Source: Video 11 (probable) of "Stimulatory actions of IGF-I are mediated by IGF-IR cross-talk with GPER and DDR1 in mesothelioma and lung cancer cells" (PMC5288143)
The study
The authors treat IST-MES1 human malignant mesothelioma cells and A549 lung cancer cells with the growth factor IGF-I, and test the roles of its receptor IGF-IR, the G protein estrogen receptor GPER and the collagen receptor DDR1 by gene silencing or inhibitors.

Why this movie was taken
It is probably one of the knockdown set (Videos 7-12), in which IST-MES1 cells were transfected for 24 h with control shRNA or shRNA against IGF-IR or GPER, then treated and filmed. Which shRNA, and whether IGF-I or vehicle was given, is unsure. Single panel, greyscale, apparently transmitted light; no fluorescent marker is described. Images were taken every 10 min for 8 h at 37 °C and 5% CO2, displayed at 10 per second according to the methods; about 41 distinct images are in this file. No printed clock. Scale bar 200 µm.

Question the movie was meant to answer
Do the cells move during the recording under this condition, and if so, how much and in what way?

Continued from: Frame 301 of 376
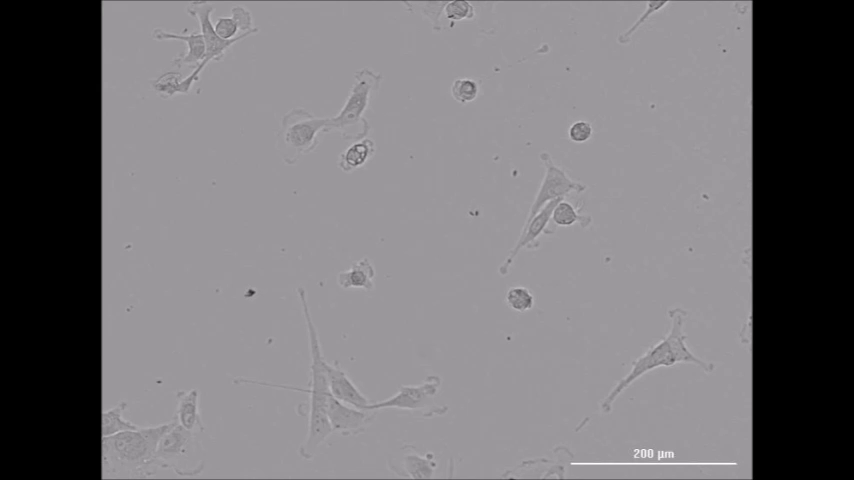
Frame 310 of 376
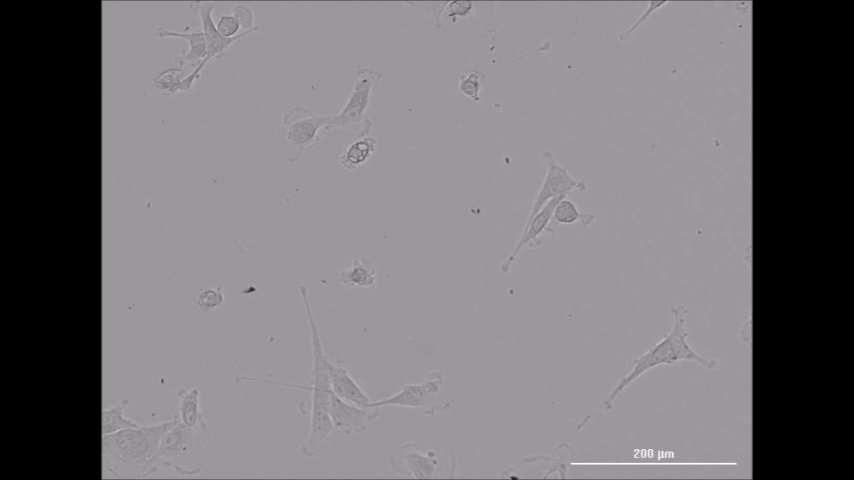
The former spindle cell moves again toward its fixed anchor. After subtracting about 3-4 µm of common drift, it shifts roughly 5 µm in that direction within about 10 min, and its near-spherical outline collapses into a smaller, irregular body with a lobe on the side facing the thread. Tension in the thread, which is faint but stays on its old line, could pull the cell; a new protrusion on that side could lead it; or a weakly held cell may simply rock as its cortex contracts unevenly or the medium moves. The lobe is small, not the broad front of a crawling cell.

The small compact cell breaks its broad side lobe into knobs around most of its margin, another loss of asymmetry without travel. In the cluster of three, the rounded cell keeps one outer arm but withdraws the finer prong beside it, probably a failed protrusion. The pair, forked cell and lower group stay anchored.

Two round cells vanish and a granular one appears elsewhere without trails, again fitting flotation.

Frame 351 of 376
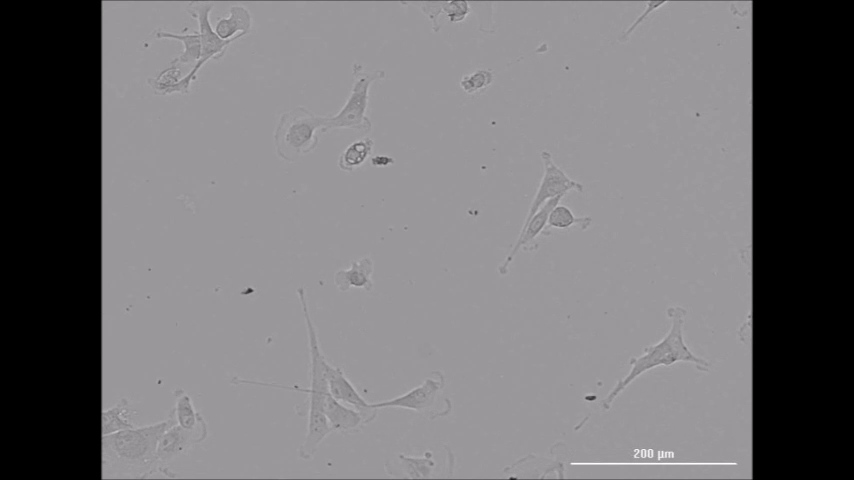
The former spindle cell moves another 11 µm or so toward its fixed anchor over roughly 50 min, after removing about 4 µm of common drift. About half comes in the first interval; the rest accrues at a micrometre or two per interval. The cell becomes an oval lying along the thread, with lobes at the end facing the anchor, and the thread remains on its line up to that end. Movement aligned with the thread for this long makes random rocking less likely. Tension in the thread and lobes gripping alongside it could both contribute, and the frames do not separate them.

The pair's left-hand cell fans out a broad, smooth lamella, gaining about 6 µm outward early and then holding it, presumably by actin assembly on new adhesions; its body follows only slightly and the bridge persists. In the lower group, the rightmost cell widens its two-lobed front and its body edges about 6 µm outward, stretching the stalk behind it. The small compact cell swaps its knobs for broad lobes on opposing sides, so it stays put. The rounded cell of the three edges about 5 µm toward its partner while its outer arm stays fixed. The forked cell remains anchored.

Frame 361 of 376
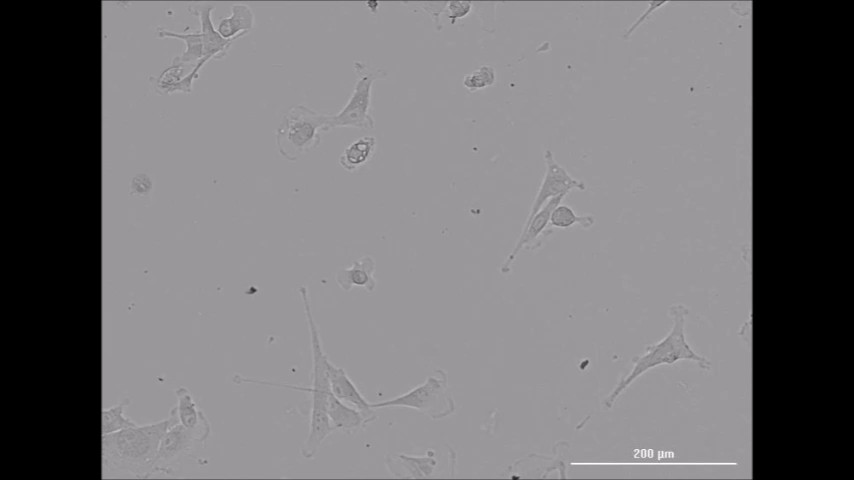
The attached cells hold their ground again over roughly 10 min, in keeping with most of this recording: their edges turn over but their bodies rarely travel. Once about 4 µm of common drift is removed, the former spindle cell moves no more than 2-3 µm, so its last advance has nearly run out. Its outline becomes more evenly lobed, without a broad front. Part of the thread still leads from the fixed anchor toward the cell, so a tension-bearing tether remains possible, not proven.

The small compact cell keeps its broad, smooth lobes on different sides of a rounder centre, so it has spread without choosing a front. The rounded cell of the three stays intact beside its partner with its outer arm held, so it still shows no division. The pair, forked cell and lower group stay anchored. Weak net travel is what a vehicle-treated, IGF-I-free culture might be expected to show whether or not GPER is depleted, so it cannot be read as the effect of losing GPER.

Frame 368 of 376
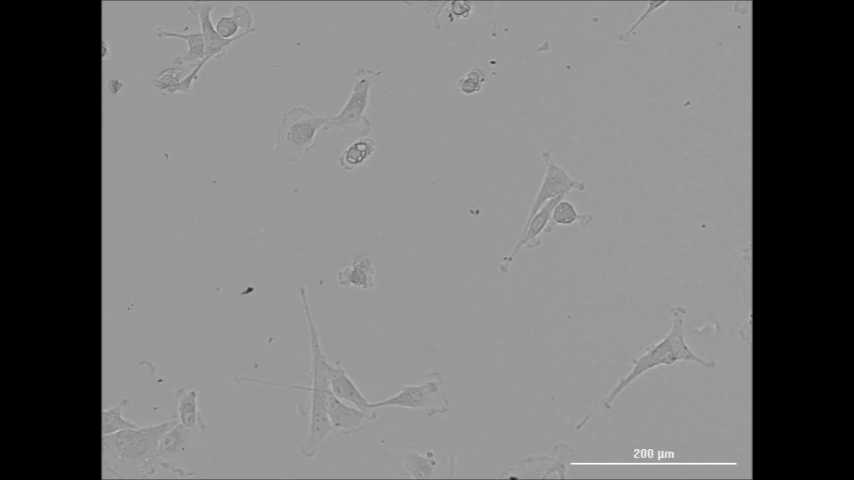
The former spindle cell gives up its last gain, slipping about 10 µm away from its fixed anchor in roughly 10 min, against only about 1 µm of common drift. It also becomes rounder and more compact. The thread can be followed from the anchor most of the way to the cell, so the two probably remain linked. The cell probably shuttles because weak body adhesions yield as contraction and tether tension shift, although movement of the medium could contribute. No front leads it.

Several broad margins recede or break up together. The pair's left-hand cell loses the clear lower rim of its lamella, so that advance was not consolidated; vesicles beside its nucleus also fade from view. The lower group's rightmost cell turns its smooth margin into separate lobes and its body slips back a few micrometres, probably partial retraction. The small compact cell breaks its broad lobes into knobs. In contrast, the rounded cell of the three becomes dome-shaped with a wider base, suggesting partial respreading rather than division. The bodies of the pair, forked cell and cluster of three stay in place.

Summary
These IST-MES1-type cells, labelled on the file's title card as shGPER with vehicle, combine actin-driven protrusion, substrate adhesion and actomyosin contraction, but rarely couple them into crawling. Molecules are inferred here, not seen. The file shows 37 images, so about 6 h if each is 10 min apart; the sibling movies that I opened hold more, so images may be missing here and times are approximate.

Most cells held their positions while their edges spread and withdrew. At about 1 h (frame 117) many cells changed in a single step: the long spindle cell and the right-hand cell of the cluster of three pulled in long processes, while thin lamellae or fringes opened on the pair, the forked cell, the lower-left group and the vacuolated cell. The spindle cell then shortened toward the bend of its upper process and rounded up there by about 4 h (frame 259), roughly 70 µm from its starting place. Later it shuttled by about 10 µm or more along the thread leading to a fixed distant tip. The compact cell kept forming and losing lobes without choosing a lasting front, and the pair kept its bridge.

Over the whole recording the forked cell's two arms lengthened by about 20 µm, partly in visible steps, while its body and tail largely held. The lower-left lamella advanced by roughly 15-20 µm before its rim faded, and a rounded cell in the upper-left cluster opened a broad fan. I saw no convincing division among the cells followed. Trackless cells that came and went were probably floating.

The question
The cells move, but weakly: they mainly remodel their edges, with little net travel. After drift correction, the nuclei or bodies I followed in the pair, the cluster's two elongated cells, the forked cell and most of the lower group shifted by less than about 5 µm, except the pair's right-hand nucleus, which slid about 13 µm toward its partner. The lower group's rightmost cell reeled in one arm by about 30 µm, replaced it with lamellae, and edged out and back late on. The main exception is the spindle cell, displaced by rear retraction and contraction toward a small gripping fan (frames 117, 192, 217), not by an advancing broad front.

This is the baseline for the shGPER arm, without IGF-I. The paper's vehicle movie with control shRNA also shows mostly lamellar remodelling and little net travel, so low motility here is not evidence of a GPER effect. The paper's IGF-I/shGPER movie also shows little net travel, but the decisive comparison, IGF-I with control shRNA, is not available: the file in that place repeats the vehicle control. Few cells and no replicate fields add to the limits, and knockdown itself is not visible.

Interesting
1. The spindle cell first shortens along its shaft, then lies and shuttles along a beaded thread that persists throughout (frames 117-368). Rear retraction is well supported; whether the thread pulls or is only a passive retraction fibre is open. Rounding cells commonly leave such fibres (PMC10165398). Label membrane and paxillin, cut the strand by laser and look for recoil, and compare with myosin inhibition.

2. Several cells recoil or open lamellae in the same step (frame 117). A dish disturbance, a longer gap between images, or a shared signal could explain it. The synchrony is clear, its cause is not. Record stage, temperature and time stamps, and repeat with several fields of the same dish.

3. The forked cell extends two arms while its tail stays put, with a thin strip lying separately in line beyond it (frames 61-368). Failed tail release or competing fronts could prevent travel; the strip may be a remnant of earlier crawling. Image actin and adhesions, or cut one arm or the tail.

4. The oval cell keeps large vacuoles throughout while gaining a lobed fringe. This could reflect macropinocytosis, transfection stress or slow degeneration. Persistence is clear; the cause is a guess. Use dextran uptake, LAMP1 and viability dyes, with untransfected controls.

